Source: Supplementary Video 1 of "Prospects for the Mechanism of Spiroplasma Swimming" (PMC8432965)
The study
The authors review what is known about how Spiroplasma moves and propose a working model. Spiroplasma are small helical bacteria without a peptidoglycan layer that live as parasites of arthropods and plants. Their motility is unrelated to flagella and pili. The review considers an internal cytoskeletal ribbon made of fibril protein and the bacterial actin MreB.

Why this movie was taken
It shows the basic appearance and behaviour of living cells. Spiroplasma eriocheiris is filmed by phase-contrast microscopy in medium containing 0.6% methylcellulose, which raises viscosity. No mutant or drug treatment is stated. There is one greyscale panel, with no fluorescent marker; cells appear dark on a grey background. Playback is real time; the frame interval is not stated, and about half of the file's frames are duplicates. The field is stated as 37 µm × 23 µm (about 0.03 µm per pixel at 1200 pixels wide). No clock or scale bar is visible in the frames seen.

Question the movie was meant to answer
What do individual cells do over time in viscous medium, in position, orientation and body shape?

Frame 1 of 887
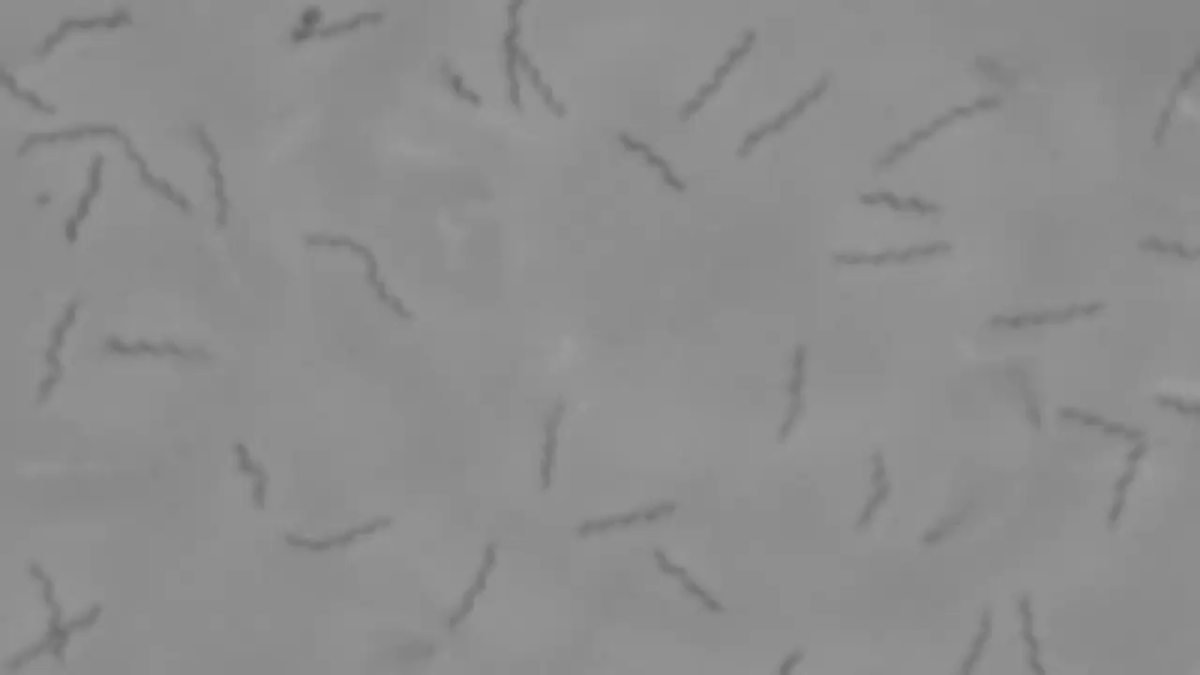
Each Spiroplasma cell is a flexible helical tube: a membrane with no peptidoglycan wall, thought to be held in its coil by an internal ribbon of fibril protein and MreB running along the body. In earlier work on Spiroplasma, the helix switches handedness starting at one end, and the boundary between left- and right-handed segments travels to the other end as a kink. The body on either side of it rotates, pushing on the fluid and driving the cell forward without flagella or pili. How ribbon and MreB generate the switch is still a working model. Methylcellulose raises the medium's viscosity, and the movie asks how cells then change position, orientation and shape.

At the start, several dozen cells lie well dispersed in all orientations, mostly about 2–4 µm long, with the fine zigzag outline expected of a helix seen side-on. Many are nearly straight, but the enlarged cell is sharply bent between two arms, as a cell carrying a kink would be; passive flexing could look the same in a still. A longer bent body nearby, about 6 µm, may be a cell before division or two cells end to end. A few cells touch or cross. Swimming cannot be judged yet from one frame.

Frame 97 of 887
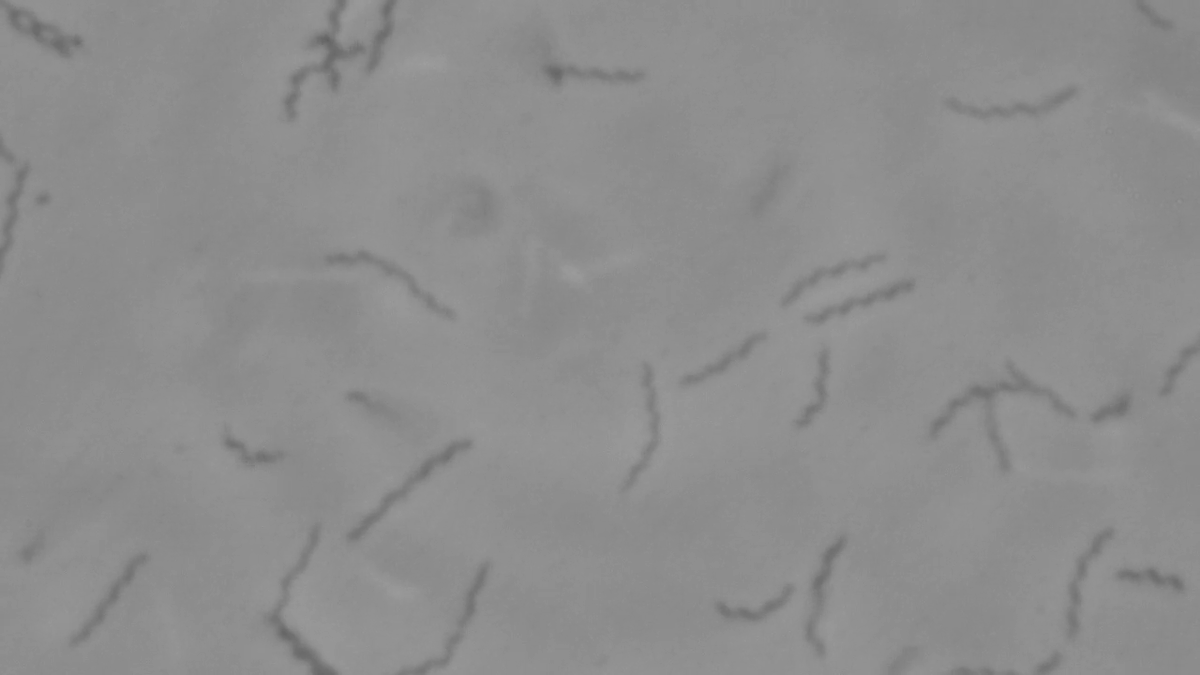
The cells are swimming individually. They travel in different directions while a speck near the left edge stays fixed, so stage drift cannot explain it and a shared current is unlikely. One roughly 4 µm cell covers about three body lengths, from the upper edge to below centre, keeping its helical outline while its heading swings. The sharply bent, isolated cell left of centre nets only about 1 µm, but goes from bent to sharply hooked, nearly straight, then arched. Shape change and net travel are therefore not tightly coupled in every cell.

A roughly 3 µm cell coming up beneath it shows how bending can drive travel. As it swims about 5 µm, sharp bends form near its leading end and lie in its trailing third about two frames later, while the body threads past them. It then backs away about 3 µm, so its thrust reverses, as S. eriocheiris is known to do (PMC5289999). This is how a travelling kink should look, with ribbon and MreB probably driving it, although handedness itself is not visible. In the bent cell that makes no progress, the bend instead stays near mid-body for about 30 frames.

Cells also cross, form V- and Y-shaped groups, then regroup, so these contacts or overlaps are mostly brief. The sharply bent cell remains one body throughout, whereas the roughly 6 µm bent body near it parts within a few frames into two cells that had met end to end.

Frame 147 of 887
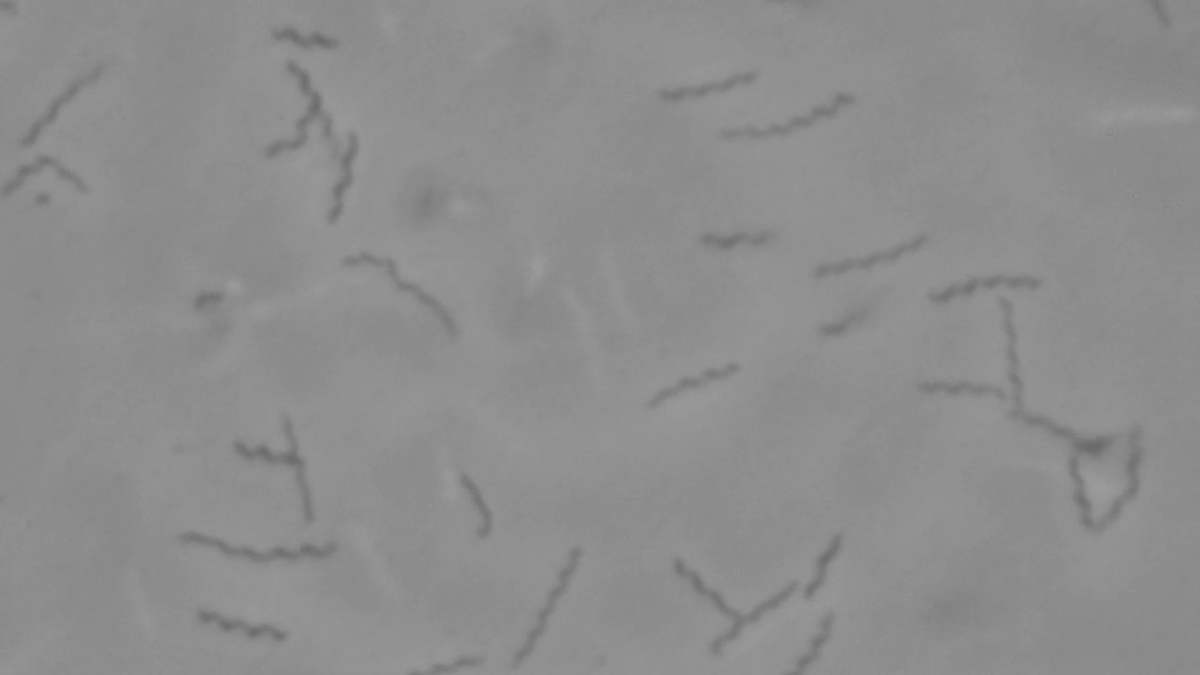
Swimming continues, and bends can now be followed along a cell as it advances. One roughly 4 µm cell near the upper edge covers about 7 µm while its body goes from cupped to tented to S-shaped to gently curved. Its tented bend appears about 1 µm behind the leading end and reaches the trailing end some six frames later. A second, opposite bend repeats the passage, staying at nearly the same place in the medium while the cell slides past it. Another cell, lower down, travels about 4–5 µm and swings from oblique to nearly horizontal, so reorientation accompanies progress. A third, left of centre, arches, straightens, folds the opposite way, then arches again, yet ends less than 1 µm from its start; its bends form and fade near mid-body.

A bend running from front to rear is what the kink model predicts, and earlier work ties it to a handedness switch along the ribbon. Repeated, reversible bending in an isolated cell also favours an internal drive over passive contact. The stationary cell's bends do not sweep rearward, which may be why it gains no ground, or it may be loosely held to the glass.

My remark that contacts are mostly brief needs qualifying: a T-shaped pair at lower left stays together through about half the interval, and the upper-left cluster only loosens. Adhesion is possible, as is simple overlap.

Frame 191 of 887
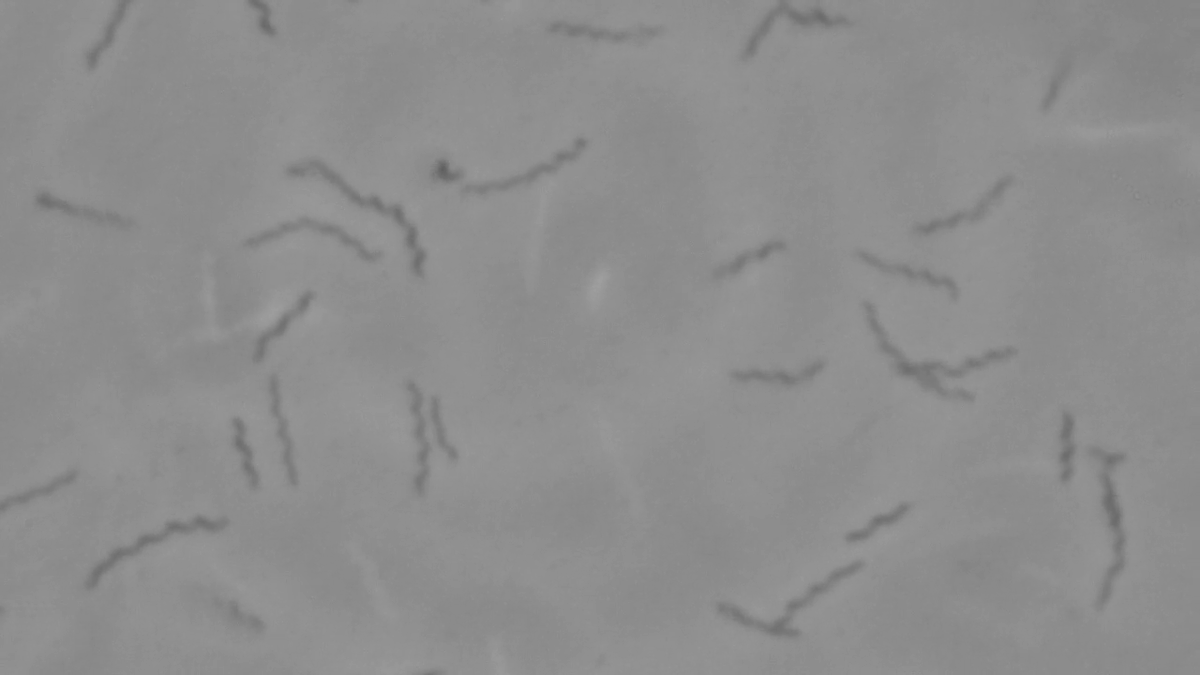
The cells keep swimming in the viscous medium, and contact does not stop them. One roughly 4 µm cell crosses about 8 µm from right of centre toward upper left, while its body goes from gently curved to wavy, nearly straight, arched and cupped. Bends pass from its leading to its trailing end as it advances; the last arch holds nearly still in the medium while the cell slips past it. This is a kink travelling rearward, as a handedness switch along the ribbon should do. A longer cell at lower left first moves about 1 µm one way, then about 4 µm the other, so its thrust reversed; once it goes the second way its bends too run toward the new rear.

The dark spot this swimmer approaches is probably another cell standing on end: it briefly tips over to show a few helical turns.

Contacts differ in duration. Right of centre, neighbours slide alongside one another, briefly lie as a bundle, then splay into crossed curves. The looped group near the right edge resolves into separate cells, so it was not one coiled cell. The T-shaped pair slips toward the end of the longer cell and finally parts, pointing to overlap or weak adhesion. A V-shaped pair at lower right stays joined throughout, so stronger attachment, or incomplete division, remains possible there.

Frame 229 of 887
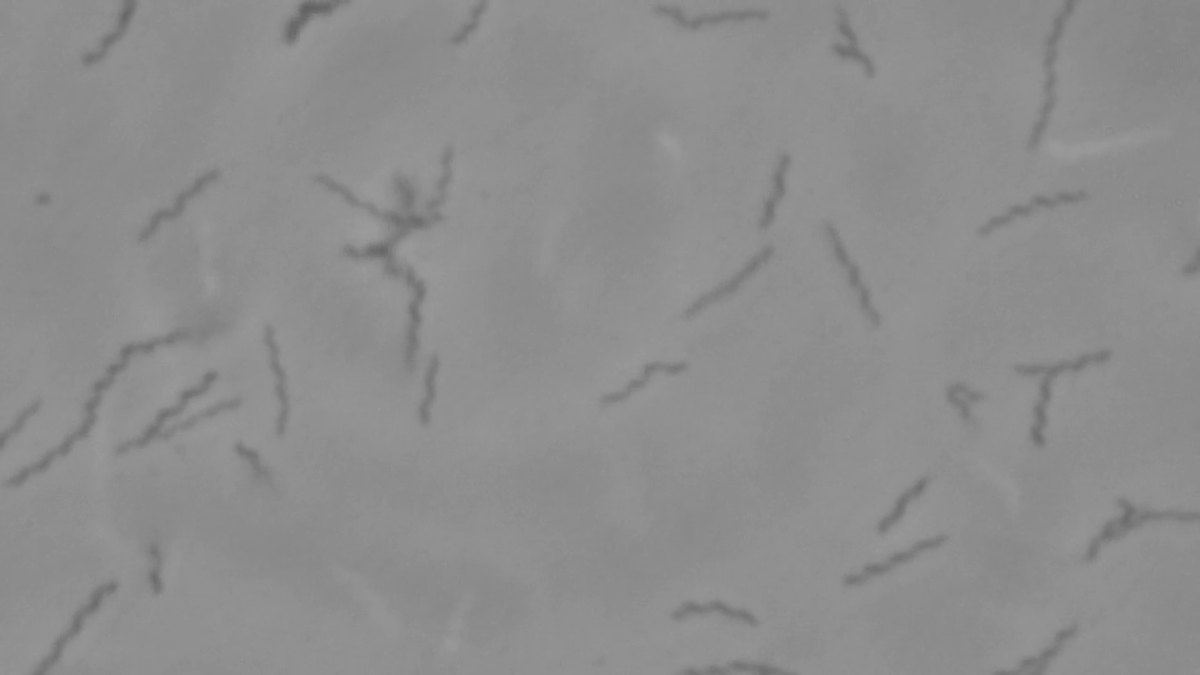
Swimming is now bringing cells together into a tangle while freeing others. At upper left, the long bent cell and the arched cell beneath it meet, a neighbour arrives from the right, and another probably slides up alongside from below. They form a cross, then a branched cluster whose arms keep rearranging around a nearly fixed junction. The cells therefore still bend while making little joint progress; weak adhesion or entangled helices could hold them, though overlap in depth would look similar.

Elsewhere, a cell right of centre travels about 4 µm leftward, mostly early, then slows and ends sharply bent, so thrust varies within one cell. At lower left, a long body comes into focus with one end still blurred, showing that movement is also in depth. The on-end cell beside the upper-left cluster blurs and fades, probably also by moving in depth.

The V-shaped pair at lower right parts early, ruling against my suggestion of strong attachment or incomplete division.

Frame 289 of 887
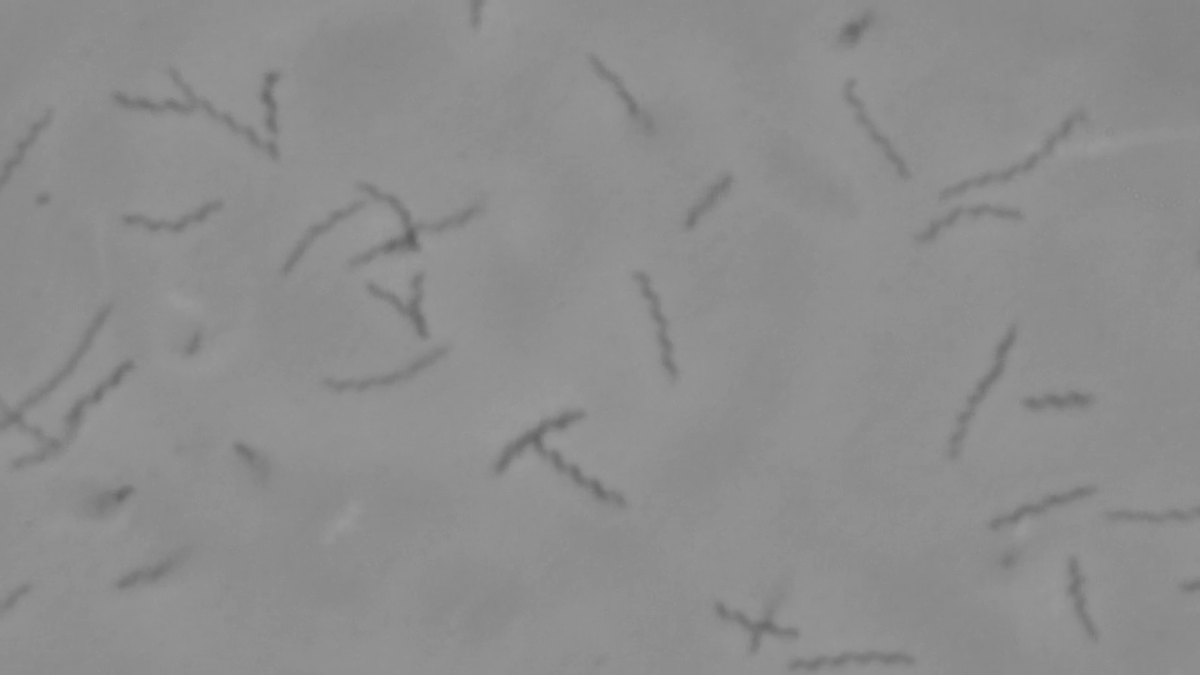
The upper-left tangle is now exchanging cells rather than trapping them. Its junction stays nearly fixed while one arm thickens as neighbours line up along it. Several cells then extend end to end toward the centre, and a gap opens between them and the junction. They meet a cell arriving from the right, cluster briefly, then leave a T-shaped pair. By the end the original star has also loosened into crossing cells and a Y-shaped pair. A lasting junction with departing members suggests weak adhesion, perhaps to the glass, that thrust can break; overlap in depth could add to it.

Left of the tangle, two isolated cells each travel nearly 5 µm while alternating between straight, arched and sharply bent. In the lower one a bend starts near mid-body, sharpens as it slips back and leaves at the trailing end, so this kink's rearward passage is visible. An earlier bend in the same cell stays near mid-body and brings little progress. A neighbour bends similarly but advances little, so bending again does not guarantee travel.

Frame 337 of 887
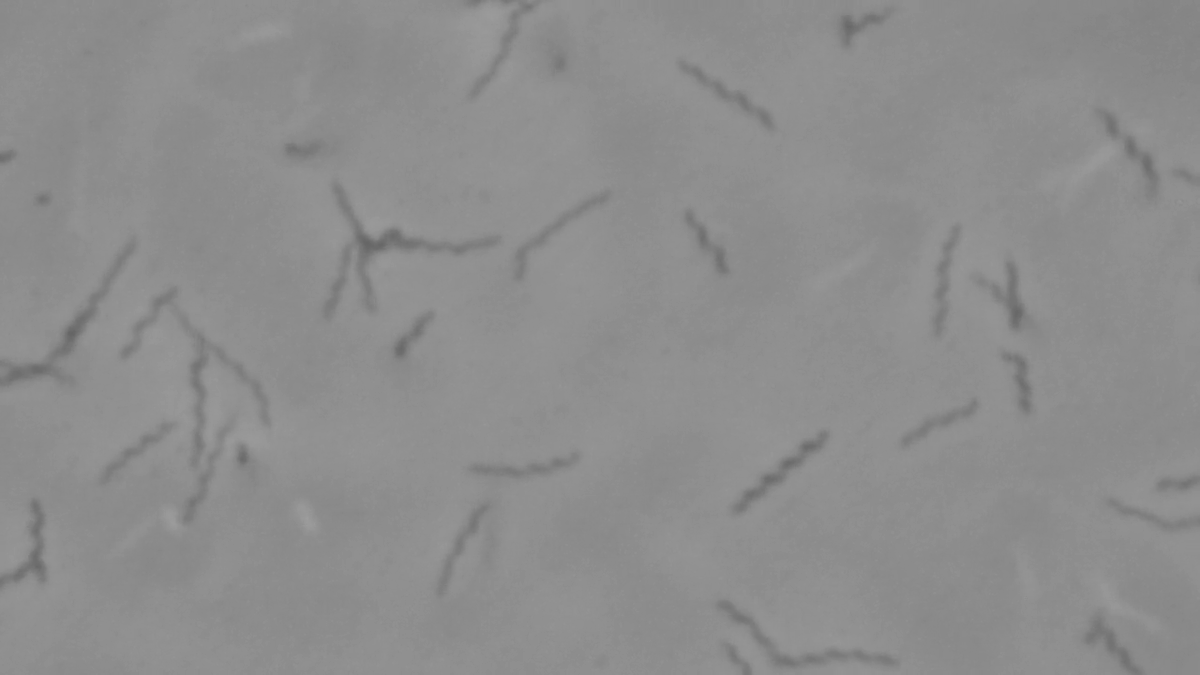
Thrust is breaking some contacts while the upper-left tangle reassembles. The centre T-shaped pair first opens into an end-to-end chain with a third cell, then its right-hand member pulls free. That cell travels roughly 6 µm in all, swinging from one diagonal to the other while keeping its helical outline, so the bond gave way to ordinary swimming.

The upper-left junction shifts only about 1 µm. One member swims off to the right, yet several arms remain or regather, so the loosening I described was temporary. A sticky site on the glass or cell-to-cell adhesion could explain this, though which cells return is unclear.

At left, a long slender cell enters from below and advances about 8 µm through its neighbours at a fairly even pace. Gentle bends form toward its leading end and lie progressively farther back along the body as it moves, so kinks are moving rearward here too, though they are shallower than in the shorter cells. Beside it, a nearly stationary cell sharpens from a blur to full length, probably tilting into the focal plane, so reorientation also occurs in depth.

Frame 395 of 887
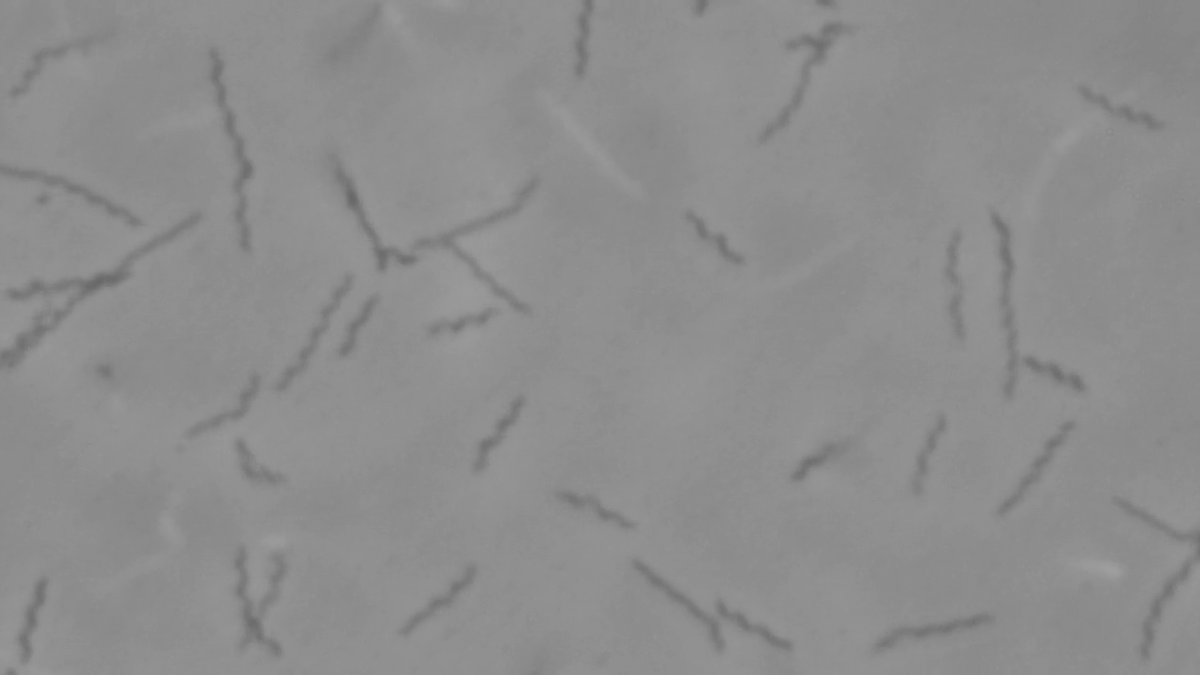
Swimming continues, and contact no longer predicts capture: cells pass through or past clustered neighbours and keep going. A cell just right of the tangle crosses about 8 µm at a fairly even pace, hooked at its trailing end, then arched, nearly straight and bent again. Midway it touches a short cell, forming a T, then carries on. That short cell shifts and tilts but ends less than 1 µm from its start, so it may be loosely held.

Another cell enters from the upper edge, crosses the tangle's upper arm and probably continues leftward, about 14 µm in all. The tangle loses a lower arm and its right arm splays in two, yet the junction moves under 1 µm and the upper arm remains. This favours a local sticky site over general stickiness, though passing cells could lie at another depth.

The roughly 6 µm body at upper left is probably two cells newly met end to end, so apparent length can mislead about division.

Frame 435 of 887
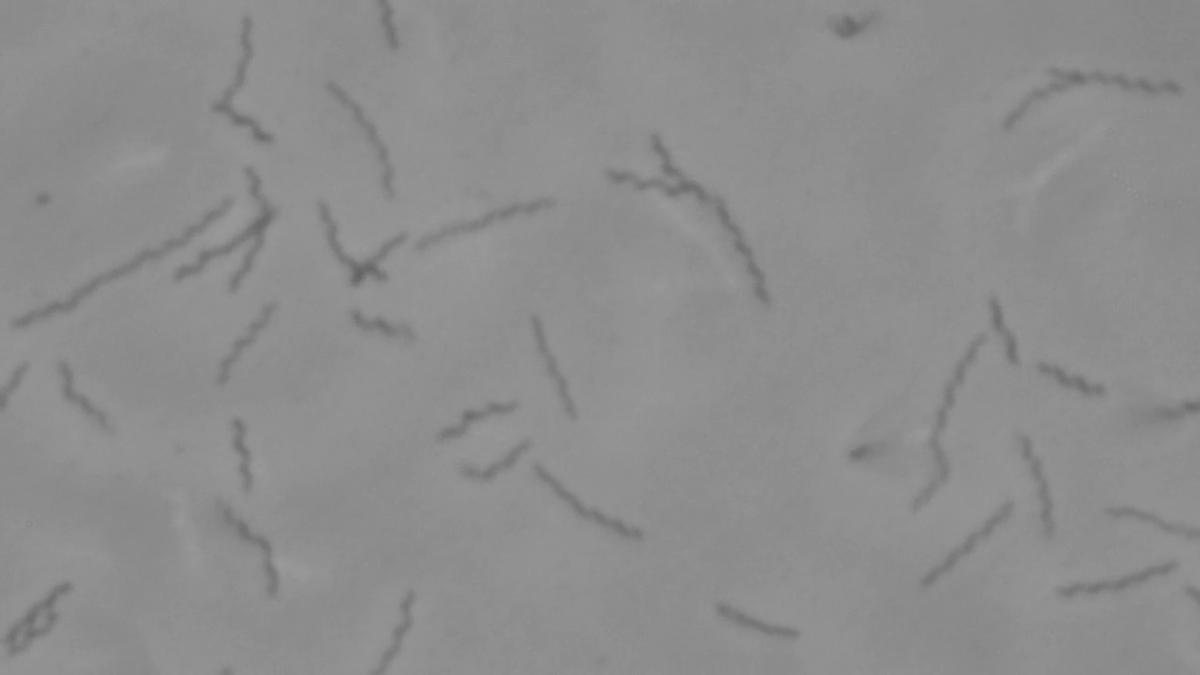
Swimming cells are repeatedly joining and parting, and the roughly 6 µm upper-left body shows that this, not division, can explain unusual length. It first shortens, darkens and thickens, probably as two helices slide side by side, then returns to full length. A gap later opens midway and both halves move independently, supporting my earlier reading of two cells end to end. Each half promptly meets a newcomer: the lower one is struck by a cell that slid about 3 µm out of the left-hand bundle.

The tangle's junction again moves only about 1 µm. Its right arm now lies just clear of it and other members change, so cells still turn over at a probably sticky site.

Below centre, an approximately 4 µm cell leaves its partner and nets about 4 µm, stalling while it arches before advancing again. Thrust therefore varies within one cell, perhaps as handedness switches pause or cancel along the ribbon, though no kink is resolved.

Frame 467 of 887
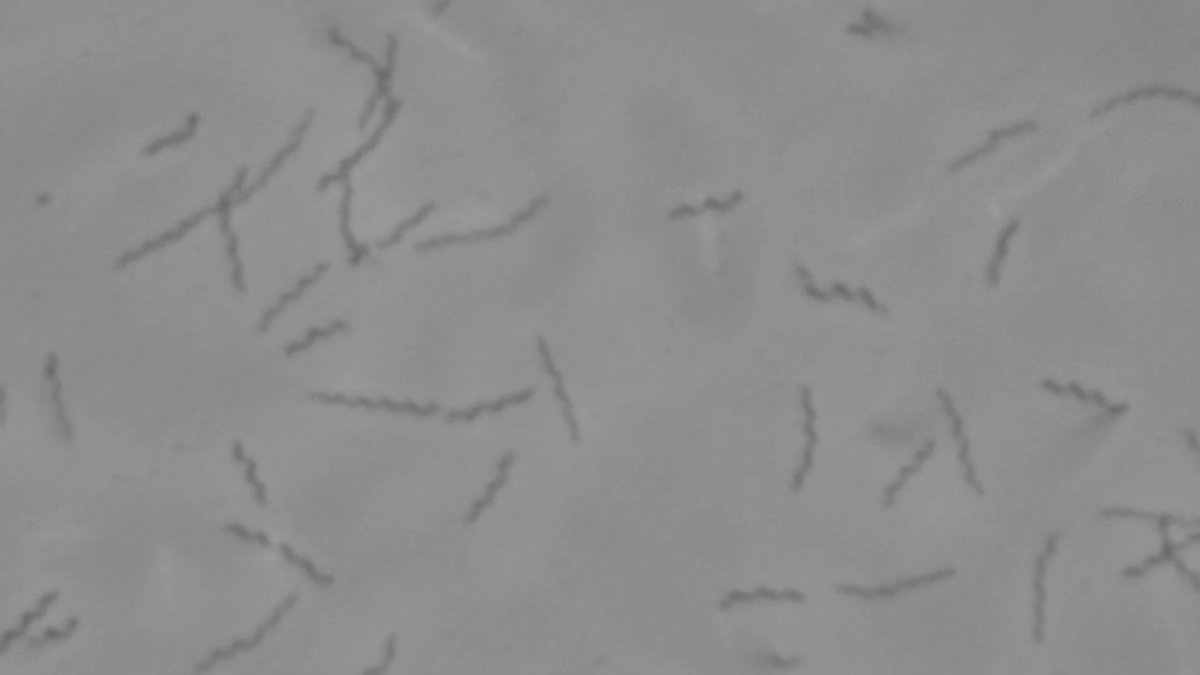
Cells are sliding along neighbours under their own thrust, and this explains the temporary thick or long bodies. Below the tangle, a roughly 4 µm cell turns from oblique to nearly horizontal and slips past a shorter one. The two briefly form one thick, dark body, then lie end to end with a small gap. The long cell has moved nearly 8 µm and the short one hardly at all, so the helices neither locked together nor shared the thrust. The sequence strengthens my side-by-side reading of the upper-left body.

Near centre, the Y-shaped group comes apart into three cells. Two leave in turn, the first travelling about 6 µm, while the third shifts only about 2 µm. A long hooked body at right also resolves into two, with no visible constriction, so end-to-end contact remains likelier than division.

The tangle's junction again moves less than 1 µm. Its right arm comes free, while a cell probably from the left-hand cross arrives and bridges it to cells above, consistent with a sticky site exchanging members.

